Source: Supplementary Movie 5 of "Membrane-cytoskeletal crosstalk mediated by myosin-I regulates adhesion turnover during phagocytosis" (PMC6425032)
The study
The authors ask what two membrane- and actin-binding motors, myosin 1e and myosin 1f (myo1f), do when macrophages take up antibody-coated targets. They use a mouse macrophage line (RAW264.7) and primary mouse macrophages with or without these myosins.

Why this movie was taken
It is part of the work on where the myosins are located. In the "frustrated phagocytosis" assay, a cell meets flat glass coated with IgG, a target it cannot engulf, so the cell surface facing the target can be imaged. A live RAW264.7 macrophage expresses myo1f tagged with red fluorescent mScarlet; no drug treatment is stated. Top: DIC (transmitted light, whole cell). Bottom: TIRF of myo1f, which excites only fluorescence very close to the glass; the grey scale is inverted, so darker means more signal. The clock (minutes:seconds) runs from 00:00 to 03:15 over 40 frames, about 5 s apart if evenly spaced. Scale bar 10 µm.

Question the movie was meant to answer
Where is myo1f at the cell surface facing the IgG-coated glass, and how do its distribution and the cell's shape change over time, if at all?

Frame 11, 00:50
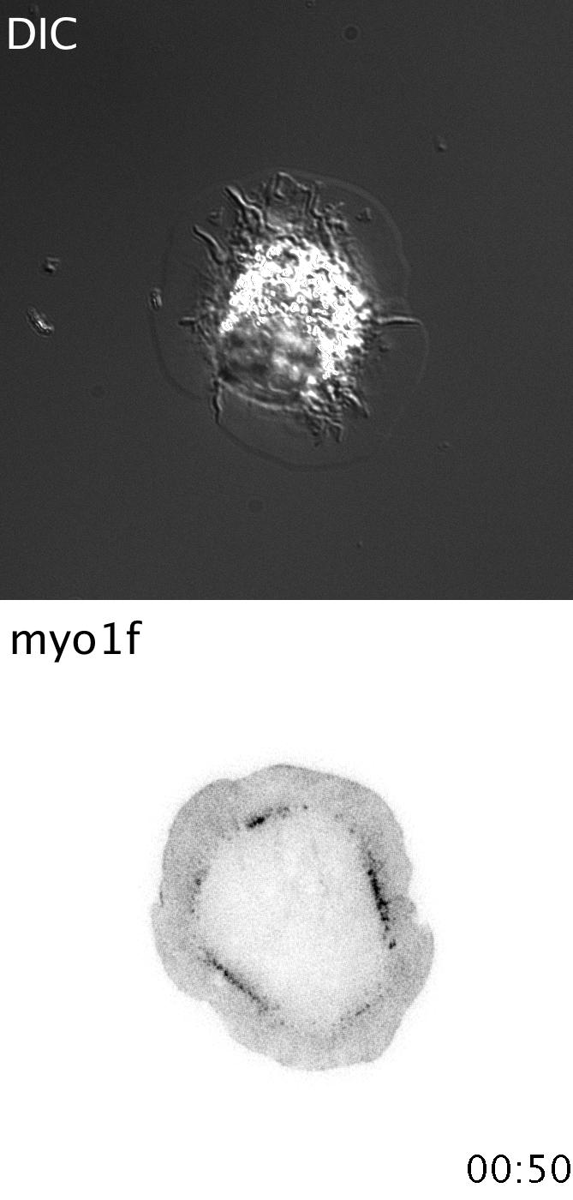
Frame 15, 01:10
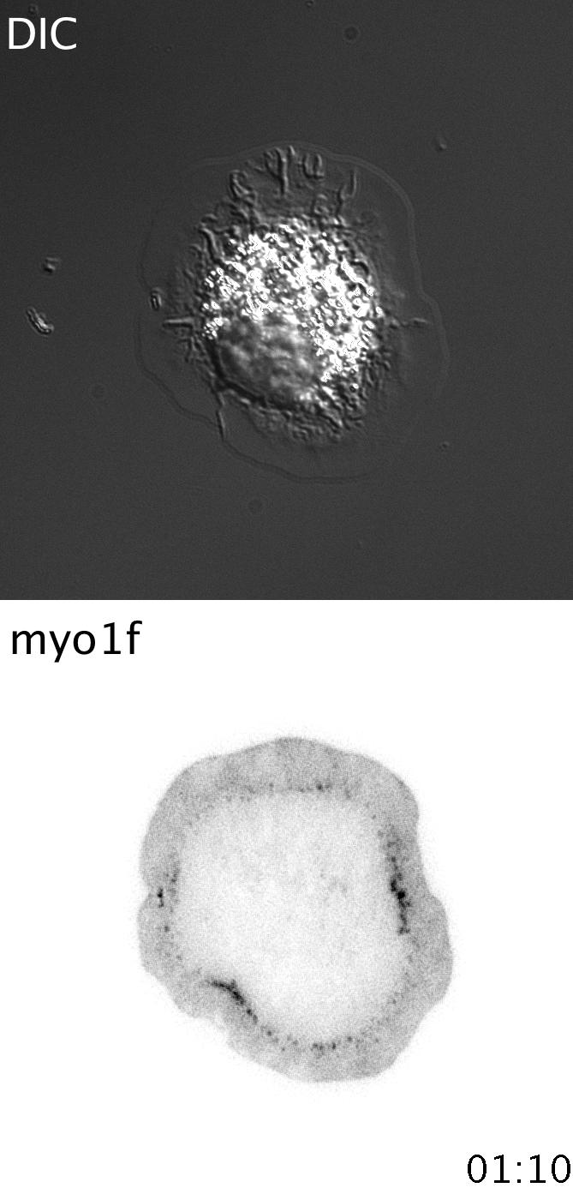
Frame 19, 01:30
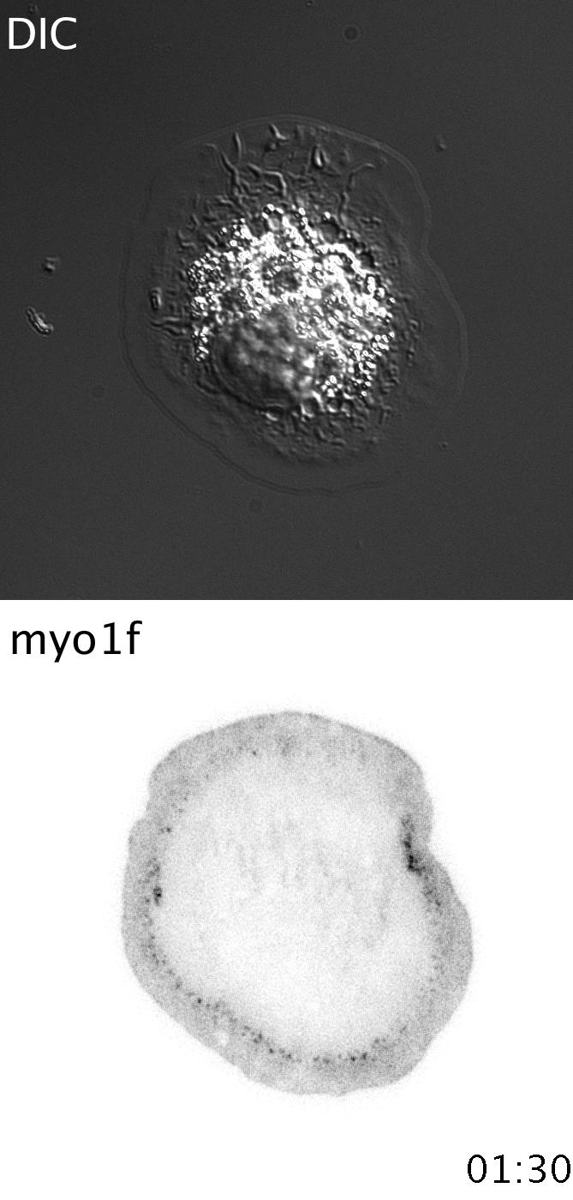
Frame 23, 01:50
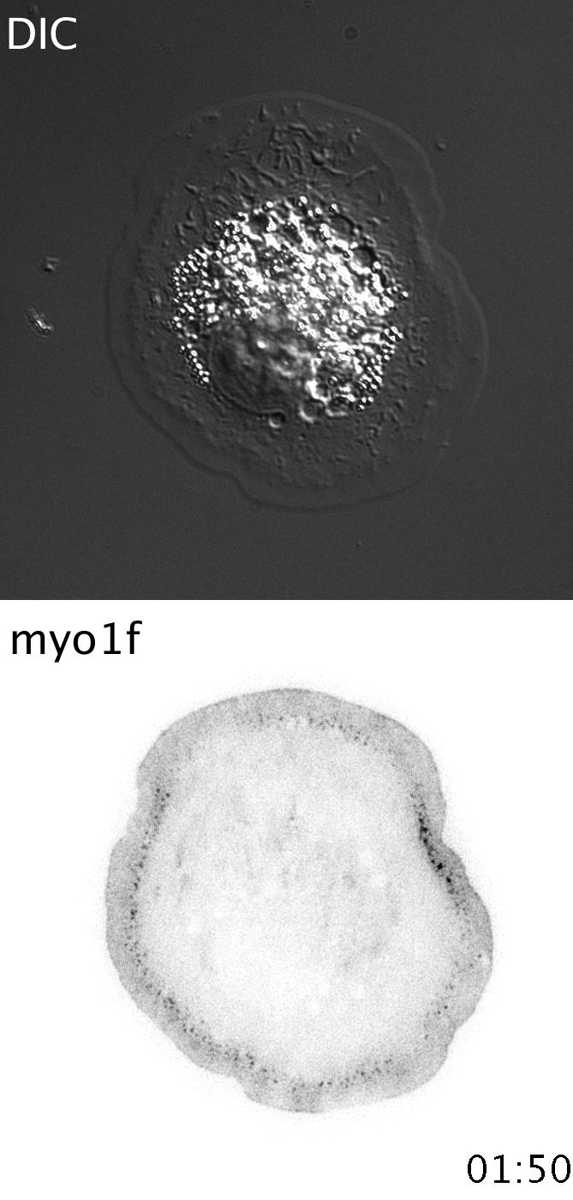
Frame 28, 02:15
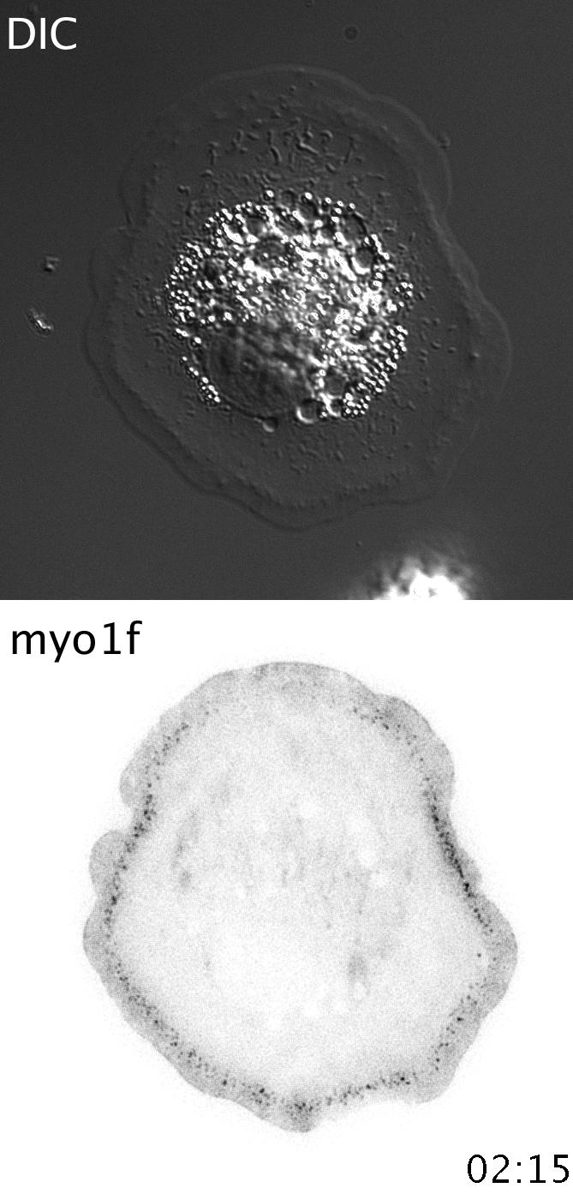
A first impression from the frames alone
A punctum pair forms ahead of the ring, stays fixed, is overtaken by the ring and fades. Seen: a bright pair arises near the left indentation at about 01:05, closer to the edge than the local ring. It stays in nearly the same place while the edge moves on, and fades by 01:45-01:50 as the ring passes outward. This is the clearest case of a single site going from birth to loss. Inference: the ring is a travelling zone of assembly and loss at fixed sites, with a lifetime of about 40 s for this pair. Sites can start in the outer band, so the ring may be where they usually mature.

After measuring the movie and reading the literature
Bright myosin pair sits on a debris particle
In one cell, a bright, stationary pair of myosin spots lies on a speck of debris that was on the glass before the cell arrived; it brightens as the cell edge closes around the speck and is gone within about 45 seconds, so it should not be used as an example of a typical adhesion of the myosin ring.

Missing first: no membrane, actin or receptor channel exists for this cell, no other opened movie tests the debris event, and only 1 of 3 specks the cell touched gave a patch. The cause is therefore untested.

The first reader saw a pair of myo1f spots form near the left indentation, ahead of the ring, hold still while the ring passed, and fade. Those pixels are confirmed, in one event. The spot moves about 0.6 µm between frames 14 and 22 while the edge advances about 6.5 µm. The local ring starts 18 px behind it and has passed by frame 18. Signal over local background climbs from 1.2 to 3.3 and is back to 1.1 by frame 24.

What was missed is in the DIC panel: a speck about 1.5 x 3 µm lies there from frame 1, before the cell arrives. The panels are in register by cell outline, and the myo1f signal sits on the speck's upper half, 0.9 µm from its centre. The indentation is the edge held up by the speck: frames 11 to 14 bring 6 px of advance there and 14-17 px on either side. Of 2191 tracks born during fast spreading, the three longest are all on this speck and 79% last one frame. The pair is thus a poor model for ring adhesions, and its 40 s duration should not be carried over to them.

The likeliest cause (about 65%, inferred) is brief phagocytic engagement: in the paper's bead movie, myo1f follows the cup rim and is largely gone after closure. Against it, two smaller specks gave no comparable patch on contact, and uptake is not shown. Membrane wrapping or light scatter could account for the signal instead (about 28%); steady scatter alone is disfavoured because the ratio rises and falls over a stationary object.

The wider idea, a ring advancing by gain and loss at roughly fixed sites, is partly supported in this cell by ordinary puncta: at frames 19-26, 30% match in place, 15% at +4 px and 6% in the control. At frames 9-18, zero and +2 px tie and shifts near the edge's own step still exceed control, so sliding is not excluded. Puncta in movies 6, 7 and 13 match in place above control, without a sliding test. The source paper already describes quickly forming, rapidly disassembling wave adhesions; what I read does not mention the speck. Supplementary Figs 5 and 6 were checked by legend only.

Decisive test: IgG-coated and uncoated micrometre beads on IgG glass, imaging myo1f with a membrane marker and actin at 1 s intervals.

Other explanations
(a) Optical or geometric: particle scatters TIRF light into deeper cytoplasm, or membrane is doubled around it, with no true recruitment: about 28%. For: refractile object; myo1f background also falls over these frames; no membrane marker. Against fixed scatter alone: ratio to background goes 1.2, 3.3, 1.1 while the particle stays put. Changing membrane wrapping could follow that course and is not excluded.
(b) Spontaneous adhesion born ahead of the ring, chance overlap with particle (the reader's view): about 5%. For: fixed, overtaken, fades; ordinary tracks of 4 or more frames are also born nearer the edge than the ring (median 5.7 px, n=64, a check, includes the particle tracks and is partly expected with a moving ring). Against: coincidence with particle and notch, extreme duration and brightness.
(c) Autofluorescent debris, mobile vesicle, stage drift or splice: about 2% together. No signal before contact; particle static within about 1 px through frame 23; smooth frame differences.

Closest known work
Nearest opened: PMC6425032 (source, opened in passages): same: myo1f at cup rims on beads and at fast-turnover wave adhesions; differs: debris event not mentioned in the passages. What is left as new is one incidental example: a myo1f patch at a particle met by a cell already spreading on IgG glass.
PMC8585483 (opened in passages): same: myo1e/f at tips of actin 'teeth' on IgG microparticles; teeth usually move forward at about 5.6 µm/min, some may be left behind; differs: 3D deformable particles.
PMC12111861 (review, opened in passages): circular waves, short-lived phagocytic podosomes; no myo1f or debris found in the passages.
PMC13142426 (preprint, opened in passages): Myo1e at basal podosomes, Myo1e/f in phagocytic rings; bead uptake.
PMC3791455 (not opened, abstract only): lamellipodium protrudes under surface-bound E. coli; abstract mentions no myosin-I.
PMC3022777 (not opened, abstract only): actin response to particle curvature in Dictyostelium.

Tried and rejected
Autofluorescence (no signal before contact). Drift or splices. Chance overlap (3 of 3 longest early tracks on the particle; disc 0.35% of swept area). 'Any debris contact recruits myo1f': rejected, 1 of 3; the lower-right speck shows a slight notch at frames 21-22 without a patch. The pair's duration as a ring lifetime: rejected (79% single-frame tracks; detection flicker at 5 s makes these lower bounds). Particle fate: intensity centroid failed after frame 23 (granules enter the window) and template matching lost it gradually. A second long-lived spot at (479,356), 18 frames from frame 23, lies on a DIC dot not clearly visible before the cell covers it; suggestive only. Several other tracks of 12-13 frames begin at frames 24-29, when the ring has slowed, with no debris check made, so long tracks are not unique to debris once spreading slows.

